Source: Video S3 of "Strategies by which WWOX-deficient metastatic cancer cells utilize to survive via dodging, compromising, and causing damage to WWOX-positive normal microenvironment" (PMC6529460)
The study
The authors ask how the tumour suppressor protein WWOX affects the behaviour of cancer cells, and how cells lacking WWOX behave when they share a dish with cells that have it. They seed two cell populations in the two chambers of a culture-insert, remove the insert to leave a cell-free gap of about 500 µm, and film by time-lapse microscopy.

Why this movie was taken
It is one of the basic, untreated co-cultures. Human breast cancer MDA-MB-231 cells, which are WWOX-negative, are on the left; mouse L929 fibroblasts, which are WWOX-positive, are on the right (both labelled in the frame). The supplement describes this as the low cell density version. Cells were seeded overnight in the insert, then filmed at 37 °C with 5% CO2; the text indicates medium with 2% serum, used to limit cell division. It is a single greyscale transmitted-light view with no fluorescent marker. One picture was taken every 10 min; no clock is printed, and the total duration is not stated. Scale bar 200 µm.

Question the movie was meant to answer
How do the cells of each population move and behave over time when the two face each other across a gap?

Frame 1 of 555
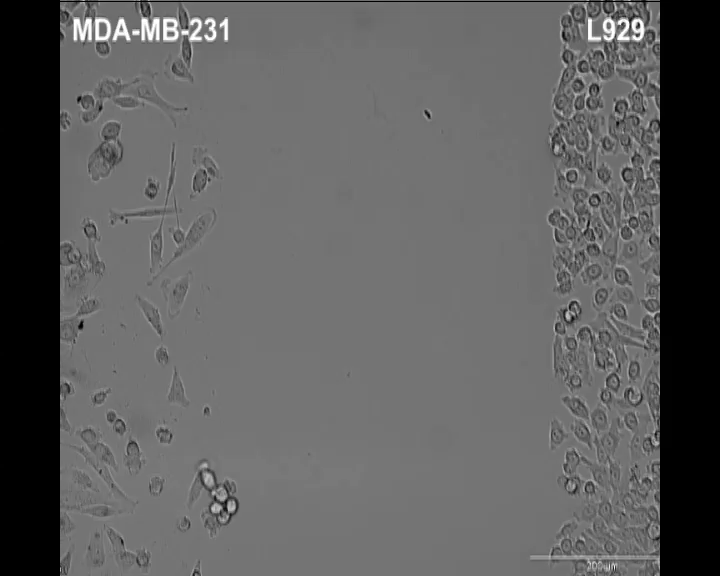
Two adherent populations face each other across bare substrate: WWOX-negative MDA-MB-231 breast cancer cells and WWOX-positive L929 mouse fibroblasts. Each moves by pushing out actin-driven protrusions, gripping the substrate through integrins and pulling its rear forward with myosin. MDA-MB-231 cells are mesenchymal-like; in other work they lack strong E-cadherin junctions and migrate largely as individuals. Fibroblasts also crawl singly, steered partly by contact inhibition, which tends to send cells at a free edge outward. With low serum limiting division, gap closure should depend mostly on migration. The experiment asks whether the populations advance alike, and whether secreted signals or later contact alter their speed, direction or survival.

At the start neither population has invaded the roughly 500 µm gap. The cancer cells are sparse and separate; many are already spread and polarised, some spindle-shaped with long thin processes, while others remain rounded. A small cluster of bright, round cells near the margin is probably poorly attached, dividing or dying; one frame cannot say which. The L929 cells are far denser, many still compact and rounded, and they keep the straight border left by the insert. This density difference matters: crowding alone could drive the fibroblasts outward, independently of WWOX.

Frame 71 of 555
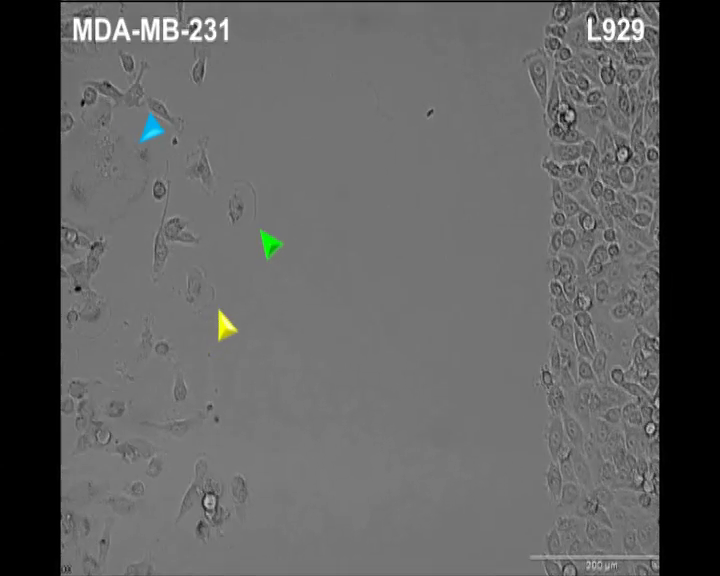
Over roughly 4 h, single MDA-MB-231 cells begin entering the gap while the L929 front mostly holds its line, gaining only about 10 µm. Two cancer cells marked by the authors spread broad, thin crescents of lamellipodium toward the open side, which fits branched actin growth at a free edge; the leading one has advanced about 50 µm. Others turn or stay put, so migration is individual and weakly directed.

Behind them, a giant cell forms. It begins as a rounded, constricted pair of bodies lying against a compact neighbour; within about 1 h the constriction and the visible border with the neighbour disappear, and one sheet over 100 µm wide spreads out, with at least two pale, nucleus-like bodies in its middle, until its contrast fades. Fusion of touching cells, or a division whose daughters failed to separate, would both give such a multinucleate cell; engulfment of the neighbour is also possible.

The L929 cells flatten and elongate, filling spaces within their band, and only an occasional cell leans outward. Crowding therefore has not yet produced the outward push I suggested. The bright cancer cell cluster has shrunk, with some cells probably attaching or detaching.

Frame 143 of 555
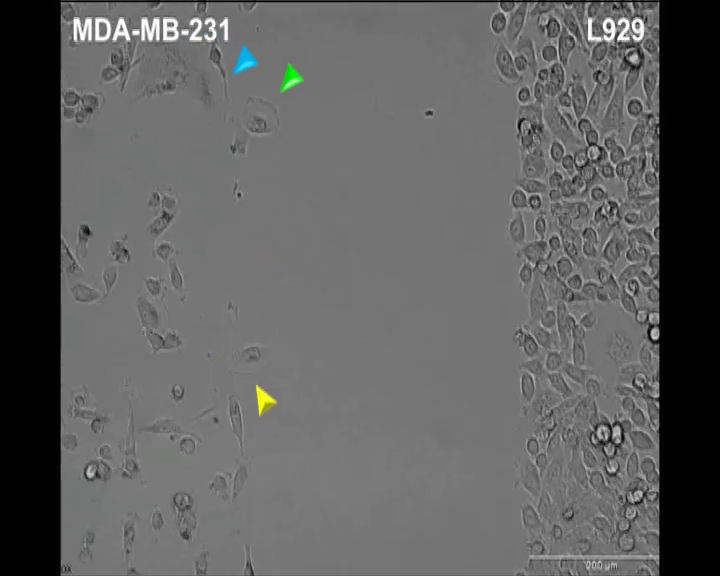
The fibroblasts now advance as a dense front: over about 4 h the L929 border moves roughly 45 µm into the gap, near 11 µm/h, while the cells stay close together. The outward push that was missing earlier has appeared, and crowding with contact inhibition remains a sufficient explanation without invoking WWOX.

The two cancer cells leading their side keep their broad lamellipodia, yet travel in diverging directions. One crawls about 120 µm, mostly along the gap edge, stretching a thin tail that is later lost; the other moves obliquely inward over a similar distance. At about 30 µm/h they are persistent and nearly three times as fast as the fibroblast front, but polarity is probably set cell by cell rather than by a shared cue from the fibroblasts. Many neighbours have rounded or clumped and gained little ground.

The giant cell also relocates by over 100 µm behind a curved lamella, so it is motile and probably healthy; a failed division or fusion remains possible as its origin. The two populations have not touched, so contact cannot explain these behaviours.

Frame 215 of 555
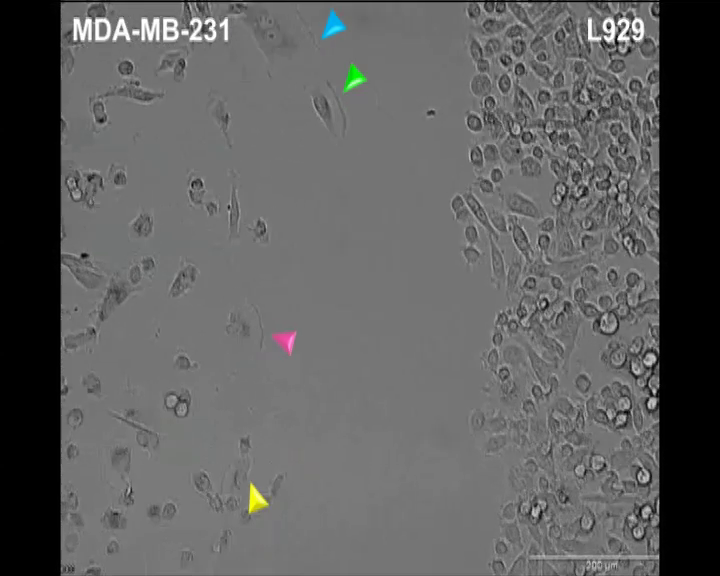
The leading cancer cells now cross the gap individually while the L929 sheet advances toward them. Over about 4 h the giant cell travels roughly 150-180 µm into the gap behind a broad lamella, about 40 µm/h; as it thins, pale round bodies with dark centres show in it, like separate nuclei with nucleoli. A smaller cell beside it crawls about 100 µm, its crescent swinging from along the gap to the side facing the fibroblasts. Another cell breaks away from a clump and moves out some 110 µm, losing and rebuilding its lamellipodium on the way, probably through cycles of Rac-driven actin growth and retraction. The cell following the margin goes about 150 µm without turning inward, then loses its crescent among neighbours, perhaps through contact inhibition. Free space could explain this mixture; an attractive fibroblast signal is not required.

The L929 border gains roughly 30-80 µm, with a bulge of elongated cells ahead. The band looks more crowded, and paired bright, round cells in both populations suggest that low serum has not fully stopped division. Contact between the populations has still not occurred.

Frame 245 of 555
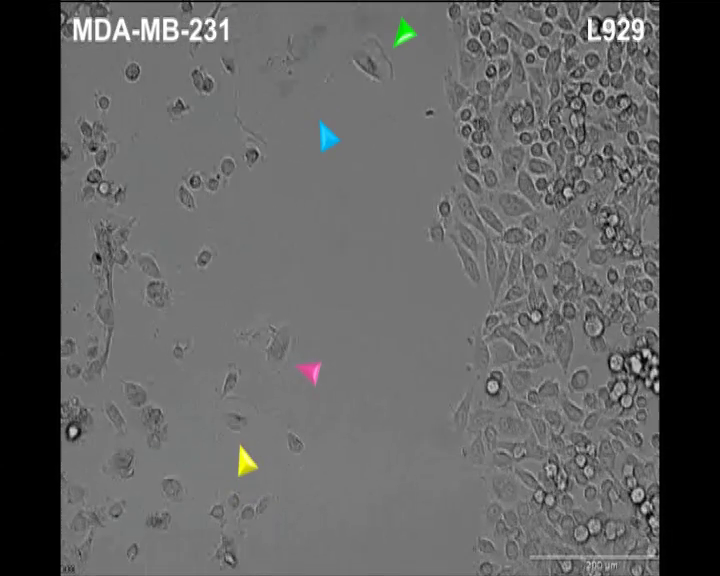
The leading cancer cells stay motile, but each steers by itself. Over about 1.7 h the small leader beside the giant cell crawls obliquely about 90 µm, its crescent still facing the fibroblasts, and ends roughly 90 µm short of them. At near 55 µm/h it moves about twice as fast as before, so no slowing is evident yet at this distance. The giant cell goes less far, and its clearest lamella now curves round the side facing the other cancer cells, so its polarity has probably shifted.

The cell that had broken from a clump advances about 70 µm, leaving a ragged trail that may be retraction fibres torn from lasting adhesions. The margin-following cell narrows, then rebuilds a crescent and travels along the gap away from its neighbours. Its earlier loss was therefore transient, which fits contact-induced repolarisation.

One bright cancer pair darkens and spreads within about half an hour, as daughters do after division. The L929 front keeps a similar pace, gaining about 20-30 µm, its outer cells elongated, and the populations remain apart.

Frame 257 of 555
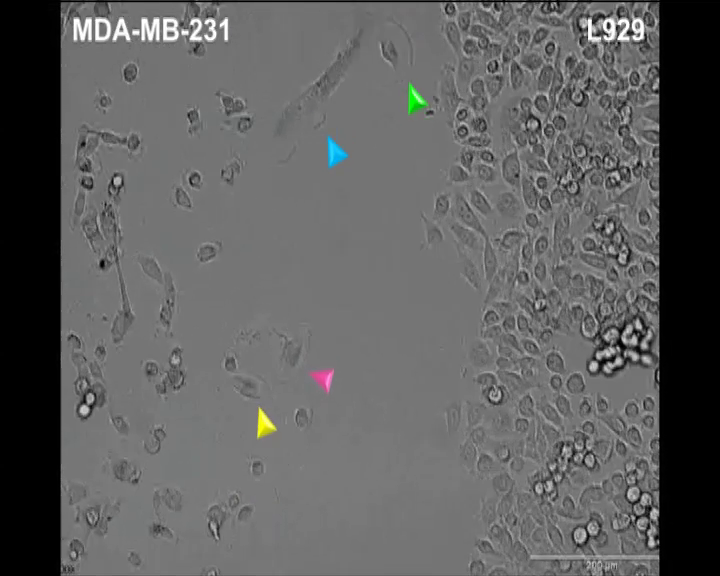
The small leader keeps closing on the fibroblasts while the giant cell, its tip lying against the leader's rear edge, gathers within about 10 min into a band about 175 µm long. The band then widens and frays at its rear-side end, with a thin lamella bowing from its flank; this suggests rapid contractile reshaping followed by renewed spreading. The leader advances about 40 µm in 40 min, and its crescent lies roughly 50 µm from the L929 border, still without contact or evident retreat.

The margin-following cell turns back toward other cancer cells and touches a slender neighbour, which then shortens into a compact body. This local collapse fits contact inhibition between cancer cells. A bright rounded cancer cell resolves into two, probably by division.

The L929 front barely advances, but a bright clump deeper in the band enlarges, probably from crowded cells losing adhesion; death remains possible.

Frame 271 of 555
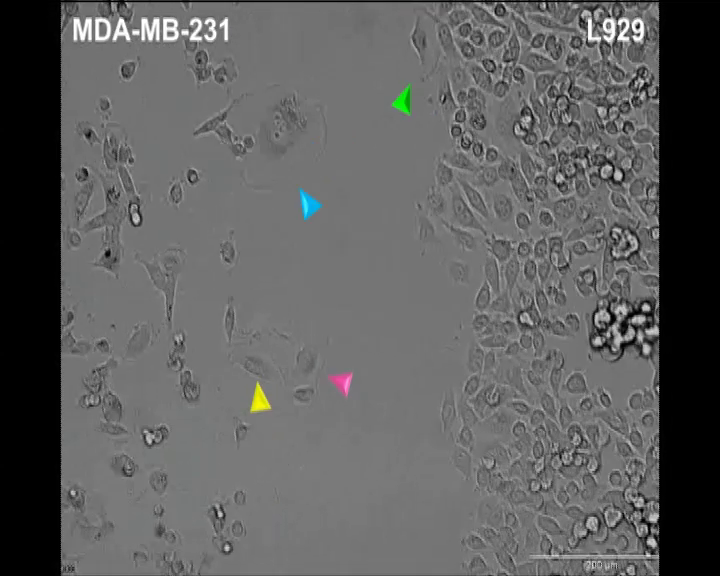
The small leader has now reached the fibroblasts: in roughly 50 min it crawls about 45 µm, and its body sits within a few micrometres of an elongated L929 cell. Their thin edges probably meet, making this the first likely contact. Neither cell rounds up, so no injury or collapse is evident yet.

The giant cell reverses polarity. Its end nearer the fibroblasts holds, then retracts abruptly, while a curved lamella spreads from the opposite end; myosin contraction and adhesion release probably pull the body back into a broad disc. The frayed end I called rear-side thus becomes the new front. Since the cell never touched L929, contact with fibroblasts cannot explain the turn. Its tip had lain against the leader, so contact inhibition between cancer cells could; a diffusible signal or spontaneous repolarisation could too.

The collapsed slender cell re-elongates away from the margin-following cell, supporting reversible contact inhibition. Another cancer cell detaches from its long tether. The ragged trail stays fixed as its maker advances, as shed retraction fibres would. The L929 front gains about 15 µm.

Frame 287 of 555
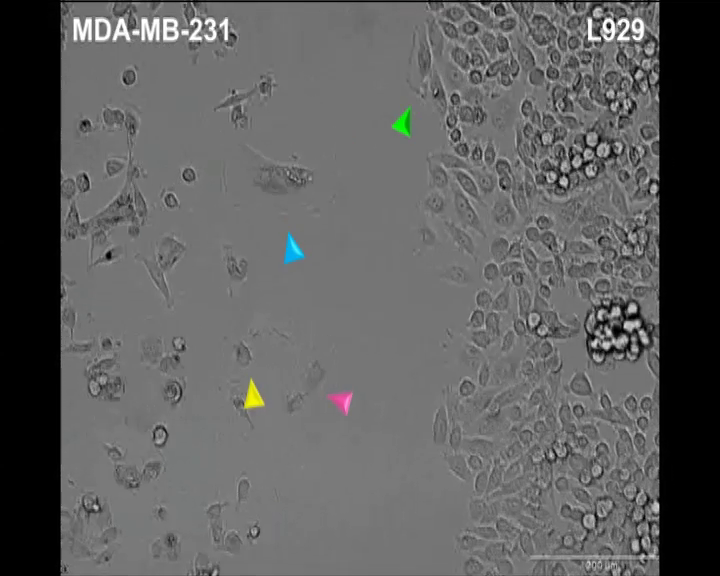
The leading cancer cell stays at the L929 border without pushing through it. Within about 50 min its body lengthens and slides about 25 µm along the outer fibroblasts, and its thin edge now bows toward the open gap. Contact has therefore probably redirected its protrusion, as contact inhibition would, and neither side rounds up or retreats abruptly.

The giant cell changes again: within about 20 min its disc gathers into a dense band roughly 90 µm long, trailing a thin tail toward two small neighbours. The tail then loses its link to them. The faint curved lamella stays open on the far side of the body and the cell shifts about 70-90 µm along the gap that way, so the reversed polarity holds. Strong myosin contraction followed by adhesion release at the old end would explain this.

Near the shed trail, both marked cancer cells narrow or become more compact, losing broad lamellae; a small cancer cell has crawled up to the trail-maker and lies against its rear.

The fibroblast front gains about 10 µm. Deeper in the band, the bright clump tightens into a ball, which suggests that its cells hold each other better than the substrate; their viability remains unknown.

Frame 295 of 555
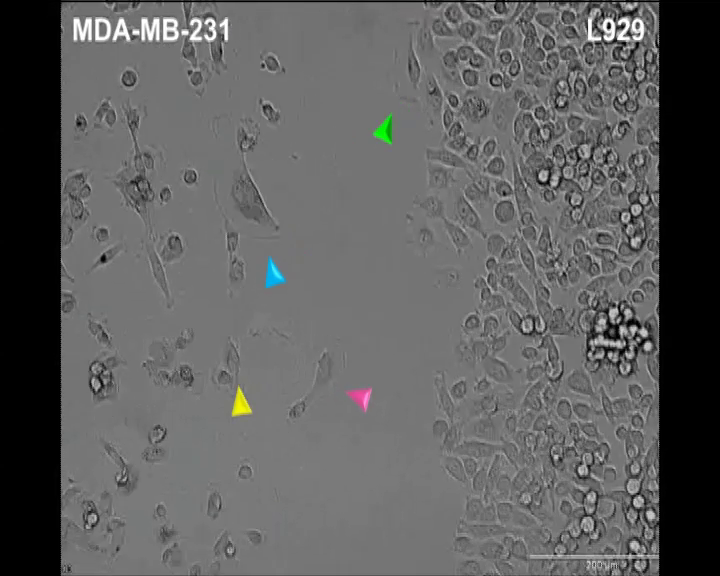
The cancer cell that touched the fibroblasts now moves off them: in about 30 min its spindle body shifts about 15-20 µm into the gap, behind a thin lamella that spreads away from the L929 border. That supports contact inhibition, though spontaneous turning could look the same, and neither side appears damaged.

The giant cell, never in contact with L929, also turns away. Its lamella first spreads widely along the gap, then collapses into a compact body that moves about 40-50 µm back toward the cancer side. It ends as a triangle stretched to a small neighbour; the smooth, straight to concave edge facing the fibroblasts suggests actomyosin tension between adhesions.

The cell that shed the ragged trail edges forward behind a faint crescent, a strand linking it to the small partner at its rear. The margin-following cell now lies against a rounded neighbour. The L929 front barely moves.

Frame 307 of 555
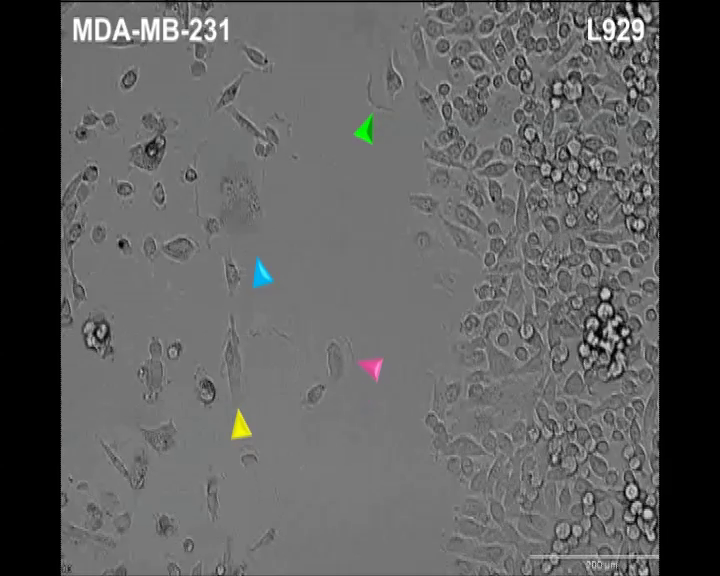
The cancer cell that met the fibroblasts now separates from them, which strengthens the contact inhibition reading. In about 40 min its body moves about 35 µm into the gap behind a curved lamella facing open substrate, and bare space lies between it and the L929 border. At over 50 µm/h it leaves about as fast as it arrived. Neither side rounds up.

The giant cell relaxes: its concave, tensed edge disappears and it spreads in place into a thin, granular sheet, while the small neighbour it was tied to elongates separately. Release of that adhesion probably lowered actomyosin tension.

The partner behind the trail-shedding cell detaches, stretches into its own spindle, then shortens and follows, while the leader edges forward behind its crescent. The margin-following cell lengthens to roughly 140 µm along the gap edge, and its rounded neighbour merges into its outline, by overlap or possibly fusion.

The L929 front gains about 15 µm; its bright clump persists.

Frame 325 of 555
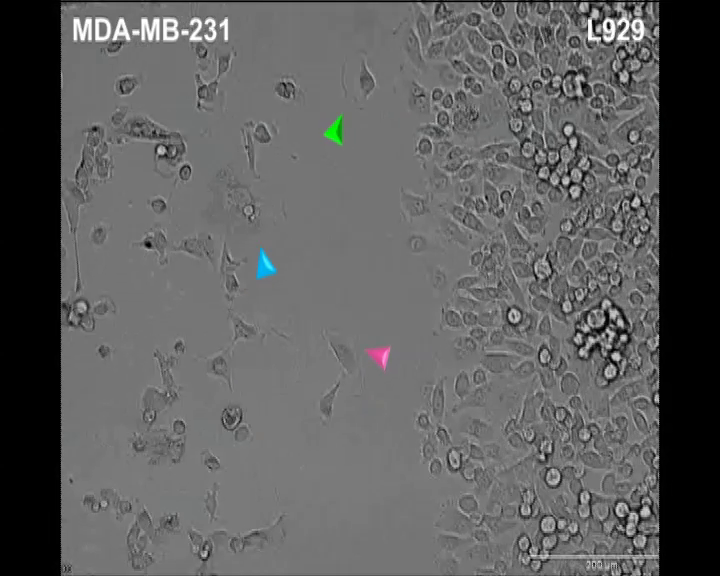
The cancer cell that met the fibroblasts keeps moving away after contact has ended, its body going about 40 µm further into the gap in an hour behind the same gap-facing crescent. No continuing touch is needed, so contact probably reset its polarity and Rac-driven protrusion then sustained it; a repellent secreted signal remains possible. In other work fibrosarcoma cells are actively repelled by epithelial cells through EphB2 and ERK (PMC6589087).

The merged margin-following cell parts into two compact bodies, which then spread separately with pointed processes. My fusion idea is therefore unlikely: the cells had only overlapped, although a late division cannot be excluded.

The giant cell stays thin and nearly stationary, but a granular lobe on its flank facing the gap develops bright round bodies, of which one remains prominent. These could be vacuoles, blebs or an overlapping cell. A small cell leaves its other flank and joins the neighbour below.

The trail-shedding cell's partner catches up and touches it, then narrows into a spindle; the leader gains only about 15 µm. The L929 front gains about 15 µm at its usual pace, while more scattered bright, round cells suggest division or loosening adhesion in the crowded band.

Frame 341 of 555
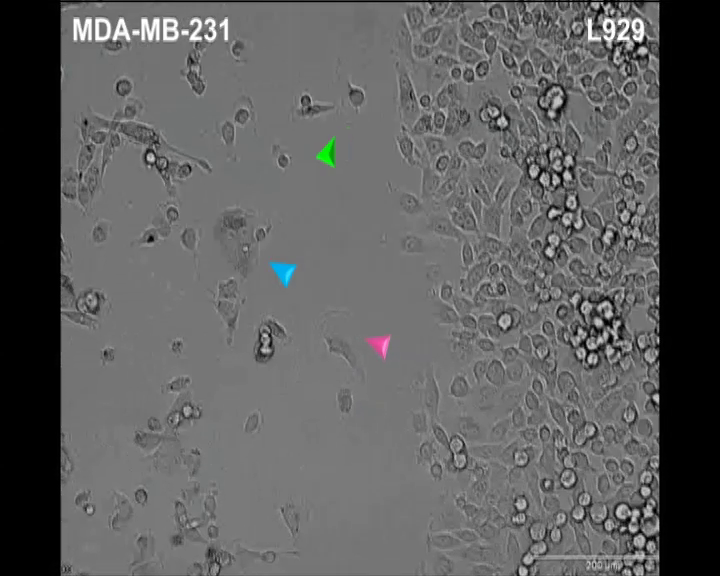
The cancer cells respond mainly to one another. The trail-shedding cell breaks from its partner and opens a thin curved lamella at the end facing away from it, while the partner shortens into a compact body; contact inhibition between cancer cells explains both.

The cell that met the fibroblasts loses its broad crescent and rounds up after moving another 25-30 µm. By now it lies about 100 µm back from where it touched them, roughly 3 h later. A neighbour crosses about 45 µm of gap toward it, but the two remain visibly apart, so reduced adhesion or preparation for division is as likely as a response to that cell.

The giant cell gathers into a narrow band, then broadens and shifts about 50 µm along the gap. Its bright body travels with it, favouring a vacuole or attached cell over chance overlap. A small cell slides along its flank.

Nearby, a rounded, dark-rimmed cancer cell comes to lie end to end with a clear, smooth sphere, which then shrinks to bright beads. A large bleb, a loosely attached partner or division could look like this. The L929 front gains little, while bright clumps multiply within the band.

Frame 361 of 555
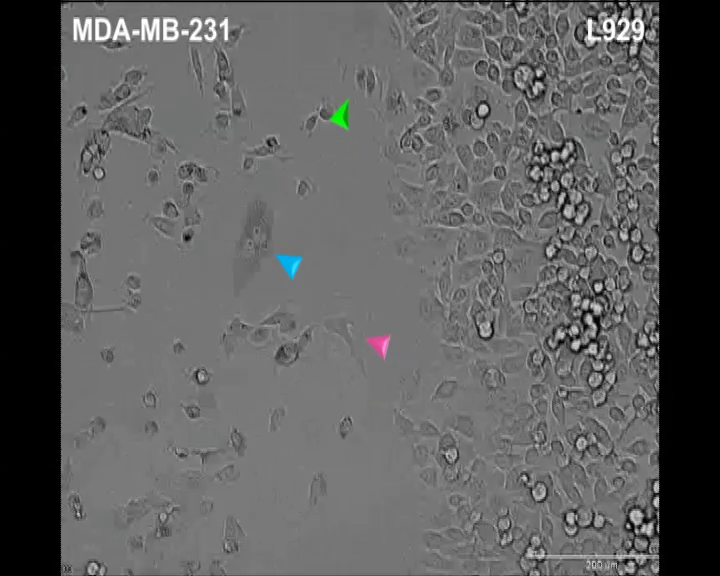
The cancer cells repeatedly touch and part, which fits weak cell-cell adhesion plus contact inhibition. The trail-shedding cell and its former partner separate further: the partner crawls about 40 µm away, while the leader's curved lamella gives way to a triangular body with a broad front and thin tail. Near the L929 border, cancer cells briefly link into a chain that then breaks. A large branched cell withdraws its long process, probably by myosin contraction after adhesion release.

The bright beads give way to one darker, granular round body that gradually elongates. That argues against dying blebs and leaves recovery from reversible blebbing, or failed cytokinesis, possible.

The giant cell becomes a tapered sheet roughly 150 µm long within about 10 min. Its pale central bodies, each with a dark dot, look like nuclei with nucleoli, so it is probably multinucleate. Where the fibroblast-contacting cell rounded up, a two-lobed cell and then two slender cells side by side appear within about 2 h, consistent with division, though without a nuclear marker their lineage is unproven.

The L929 front gains about 10-35 µm, still without driving these cancer cells back.

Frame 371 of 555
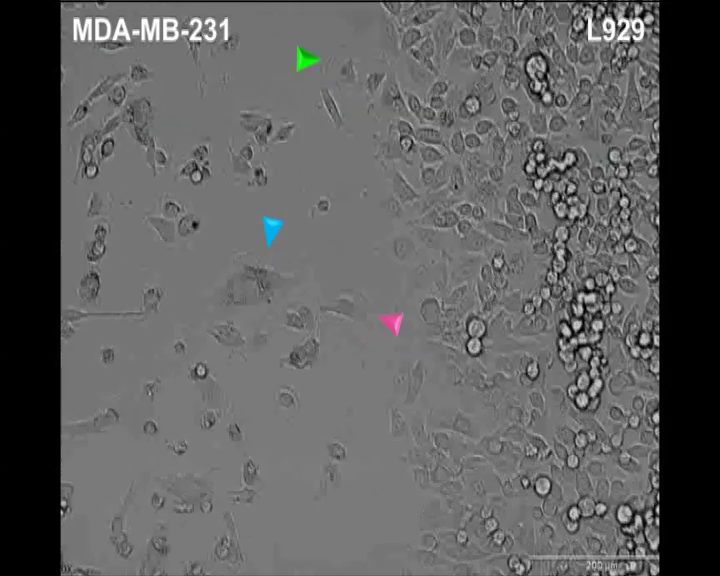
The cancer cells keep exchanging partners, staying motile but weakly attached. The two slender cells near the L929 border, which I suggested were daughters, put out a thin crescent toward open space and then part by about 40 µm, one staying beside the fibroblasts. That fits mutual contact inhibition, though their lineage is unproven. Another nearby pair also separates: one cell stretches into a spindle while the other probably heads back toward the cancer side. There, long cells reach a small group, shorten into a tight cluster and begin to disperse again.

The giant cell shifts about 70 µm along the gap, first pulled into a dense body with a straight, probably tensed edge, then relaxing into a granular sheet. The trail-shedding cell briefly fans its lamella toward L929, then narrows, a thin process still reaching a neighbour.

In this half hour the L929 front changes little. Two equal bright spheres near it suggest division, while rounded cells deeper in the band link into a longer chain, consistent with crowding.

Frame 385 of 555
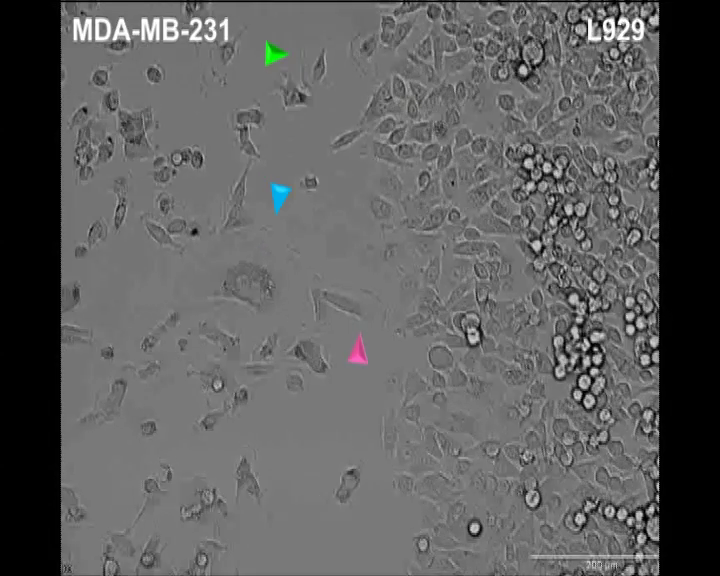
The cancer cells gather into a chain and then pull apart, which again fits weak adhesion and contact inhibition. Cells from two small groups line up end to end on the gap side. The line then breaks: one end cell heads away as a compact triangle, a pair stays together, and another stretches into a long spindle toward the giant cell.

The giant cell barely travels. It relaxes into a granular disc about 80 µm wide with two large pale bodies, each holding a dark dot, which favours separate nuclei over vacuoles. The marked cell between it and L929 lengthens almost in place.

One of the two probable daughters of the fibroblast-contacting cell moves about 40 µm further from the L929 border in about 50 min, its thin crescent facing the cancer side, and the other puts out a crescent the same way. The line's retreat thus continues without a new touch; a reset polarity, the sister behind it or a repellent cue could explain this. Nearby, the L929 front gains about 20 µm and its elongated outer cells reach a slender, probably cancer cell, without visible damage to either.

The bright L929 pair stays round for most of the interval, then overlaps, so my division reading weakens.

